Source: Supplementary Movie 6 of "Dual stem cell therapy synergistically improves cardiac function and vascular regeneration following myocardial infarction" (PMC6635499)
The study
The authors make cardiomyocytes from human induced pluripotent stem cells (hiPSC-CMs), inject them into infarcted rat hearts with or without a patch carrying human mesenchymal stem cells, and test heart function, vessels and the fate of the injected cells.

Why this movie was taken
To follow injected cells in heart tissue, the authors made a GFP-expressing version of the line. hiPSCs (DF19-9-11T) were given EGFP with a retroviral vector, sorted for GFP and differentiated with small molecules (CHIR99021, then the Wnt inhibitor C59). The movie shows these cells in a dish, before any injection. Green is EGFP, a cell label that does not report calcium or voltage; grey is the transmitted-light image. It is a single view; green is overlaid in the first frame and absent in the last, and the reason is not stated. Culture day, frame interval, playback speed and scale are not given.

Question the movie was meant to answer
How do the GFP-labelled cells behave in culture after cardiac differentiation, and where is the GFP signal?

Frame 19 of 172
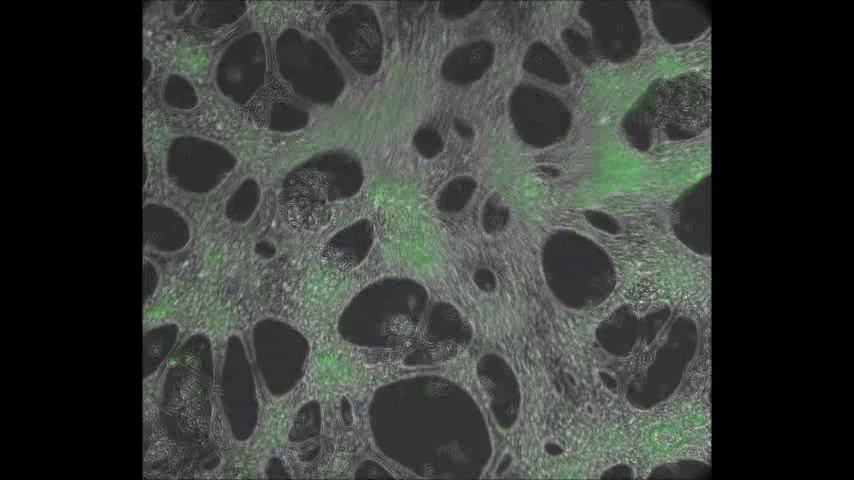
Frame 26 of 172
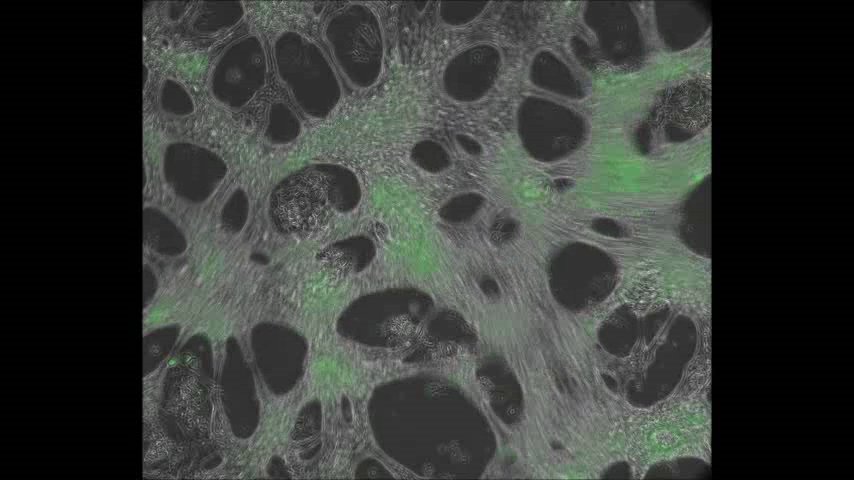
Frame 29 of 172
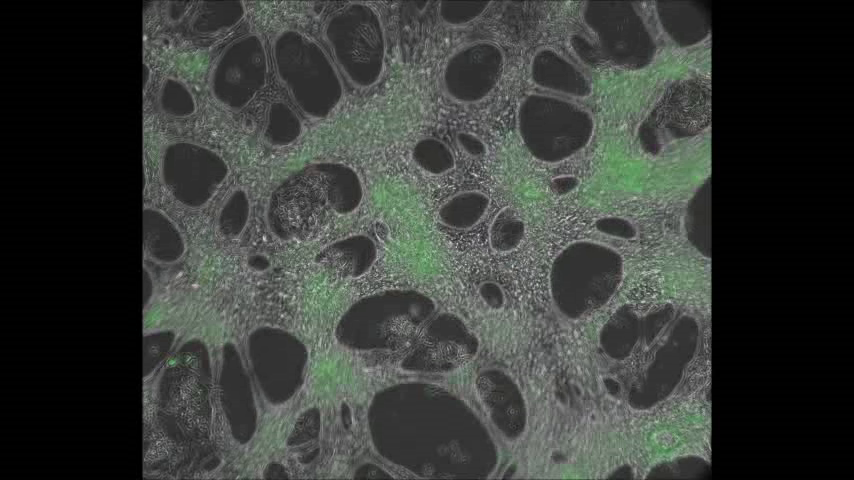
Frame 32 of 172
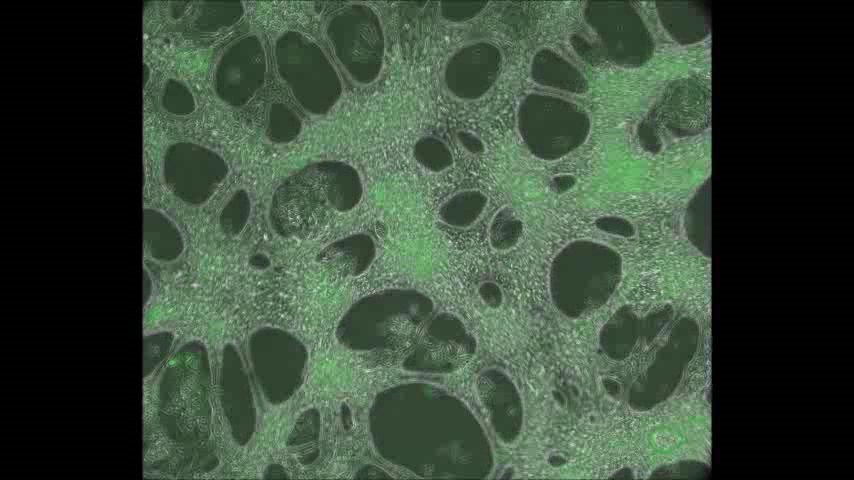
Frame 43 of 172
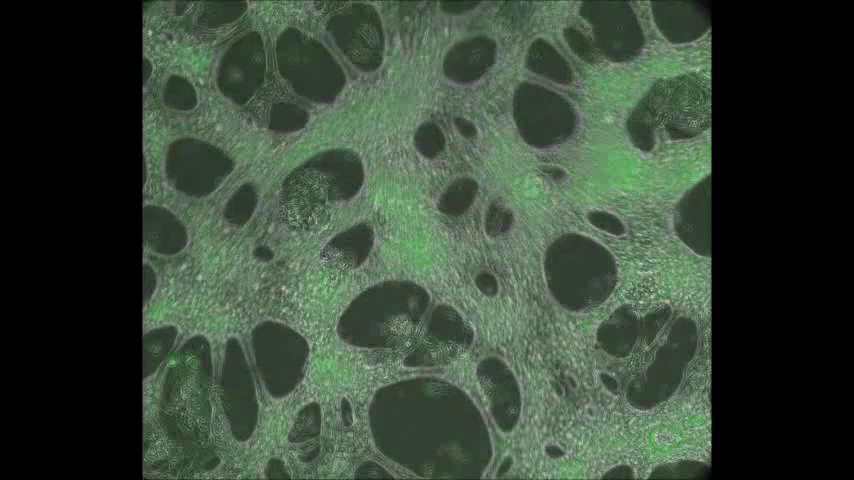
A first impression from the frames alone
The beat moves through the tissue as an ordered mechanical sequence from upper to lower regions. Seen: in each well-sampled beat the upper openings turn back down while middle and lower tissue is still drawn inward, and the lowest strands settle last. The zone of compaction therefore moves within one beat. Known: coupled myocytes conduct excitation through gap junctions, but contraction order need not follow activation order. Inference: the lag of one to two image updates, out of about seven per beat, may be long for conduction if the field is millimetre-sized. Regional differences in contraction kinetics or load, slow conduction through narrow strands, or elastic hand-over could dominate. Scale and true frame rate are missing.

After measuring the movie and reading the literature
Each beat sweeps outward across the cell net
In one dish of human stem-cell-derived heart muscle, six of six complete beats start moving in the upper centre of the view and spread outward and down, with the far tissue shortening roughly 0.4 of a beat later; whether electrical delay or mechanical pulling causes this was not tested.

What is untested comes first: this movie has no electrical or calcium signal, no scale and no true frame rate, and it is one field of one culture. The order of movement can be measured; its cause cannot.

The order is real. The movie holds about 51 distinct images, roughly seven per beat. In six of six complete beats upper tissue moves first and lower tissue last; lag maps agree between beats at 0.96-0.99, and a simulated simultaneous beat gives no lag. Compaction maps show the zone of shortening passing from the top to the middle, bottom and sides.

Displacement alone could mislead, because one region drags another, so I measured local area strain. In four of four beats its rise, peak and fall all come later lower down, and width does not grow. This speaks against the lower tissue merely relaxing late. Folding six beats gives a roughly radial pattern: peak time correlates 0.92 with distance from an upper-central origin, about 0.43 beat over 400 pixels. 'Outward from the upper centre' describes it better than 'upper to lower'.

Some measurements sit badly with a steady wave. Most of the onset delay lies between top and middle, with little from middle to bottom. Twitches narrow somewhat with distance, and the farthest tissue is stretched before it shortens. Motion blur mostly matches movement between images, yet 17.5% of strongly blurred patches exceed it; stroboscopic sampling, and hence the direction, is not fully excluded.

Two causes remain close. Excitation spreading from a focus fits the graded delay. But if the field is millimetre-sized, as Supp. Fig. 9D suggests for a similar culture, and beats last 0.5-1 s, the front moves at about 1-7 mm/s, while the paper's arrays show mostly 8-9 cm/s and about 20 ms across the mixed culture. Conduction at that speed could not give 0.4 beat. Unequal forces on a rigid dish can delay contraction under identical action potentials (PMC9299844) and need no slow conduction.

In what I read, the paper uses the movie only to show the GFP cells. Contraction waves in such sheets, including disagreement with electrical order, are published (PMC7511828); nets are known to beat vigorously (PMC5940117). I call this a new case of a known kind. Voltage or calcium imaging with fast motion tracking, repeated under blebbistatin and with pacing from other sides, would decide.

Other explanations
1. Unequal strength on a rigid dish with elastic hand-over (about 40%): excitation near-uniform, strong upper tissue shortens first and stretches the rest, which shortens on release. For: PMC9299844 reports delayed, multiphasic contraction despite identical action potentials; the farthest bin (380-440 px) is stretched to about -0.06 before it shortens; late blocks are slightly more pre-stretched (rho -0.24); onset partly stepwise; speed problem disappears. Against: delay graded over several distance bins, and median pre-stretch is tiny in both halves (-0.003, -0.004). Distal pre-stretch is also expected of a wave, so it does not decide.
2. Only contraction duration or relaxation differs (about 5%): predicts equal onset. Against: onset is delayed about as much as fall and width does not grow with distance.
3. Sampling artefact making the order or direction (about 5%): stroboscopic sampling could reverse direction. Against: blur matches motion in most patches; for: 17.5% of strongly blurred patches do not.
4. Stretch-triggered relay (about 5%): compatible with slow speed and distal pre-stretch; no direct evidence.

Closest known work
Nearest: PMC7511828 (opened, passages): hiPSC-CM sheets on electrode arrays with motion vectors. Same: contraction and relaxation waves across a sheet, propagating from the site when paced. Differs: spontaneously, contraction began at multiple sites despite a unidirectional electrical wave; a sheet, not a holed net. What is left as new: one repeatable, roughly radial shortening sequence covering about 0.4 beat in a net, seen in a single field.
PMC9299844 (opened, passages): monolayers on rigid dishes show delayed, multiphasic contraction despite identical action potentials. Same: delay, possible mechanical cause. Differs: high local variability rather than one field-wide sequence.
PMC5940117 (opened, passages): net-shaped hiPSC-CMs move more and faster than sheets, cycle 0.47 s. Same kind of net; no contraction order in the passages read.
PMC4585316 (opened, passages): murine stem-cell myocyte strands conduct at 5.5 cm/s; slow conduction, but far faster than estimated here.

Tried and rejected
Torn or partly updated frames: none seen in row and column difference maps; 12-frame events are recompression. Exact looped footage: late beats correlate up to 0.997, so a loop of the late part is not strictly excluded, but periods drift and the early beats differ clearly. Duration-only difference: disfavoured because onset is delayed. Path through tissue did not beat straight-line distance (0.89 against 0.92), so no evidence that strands steer the sequence. Dark-hole area was too weak to time beats.

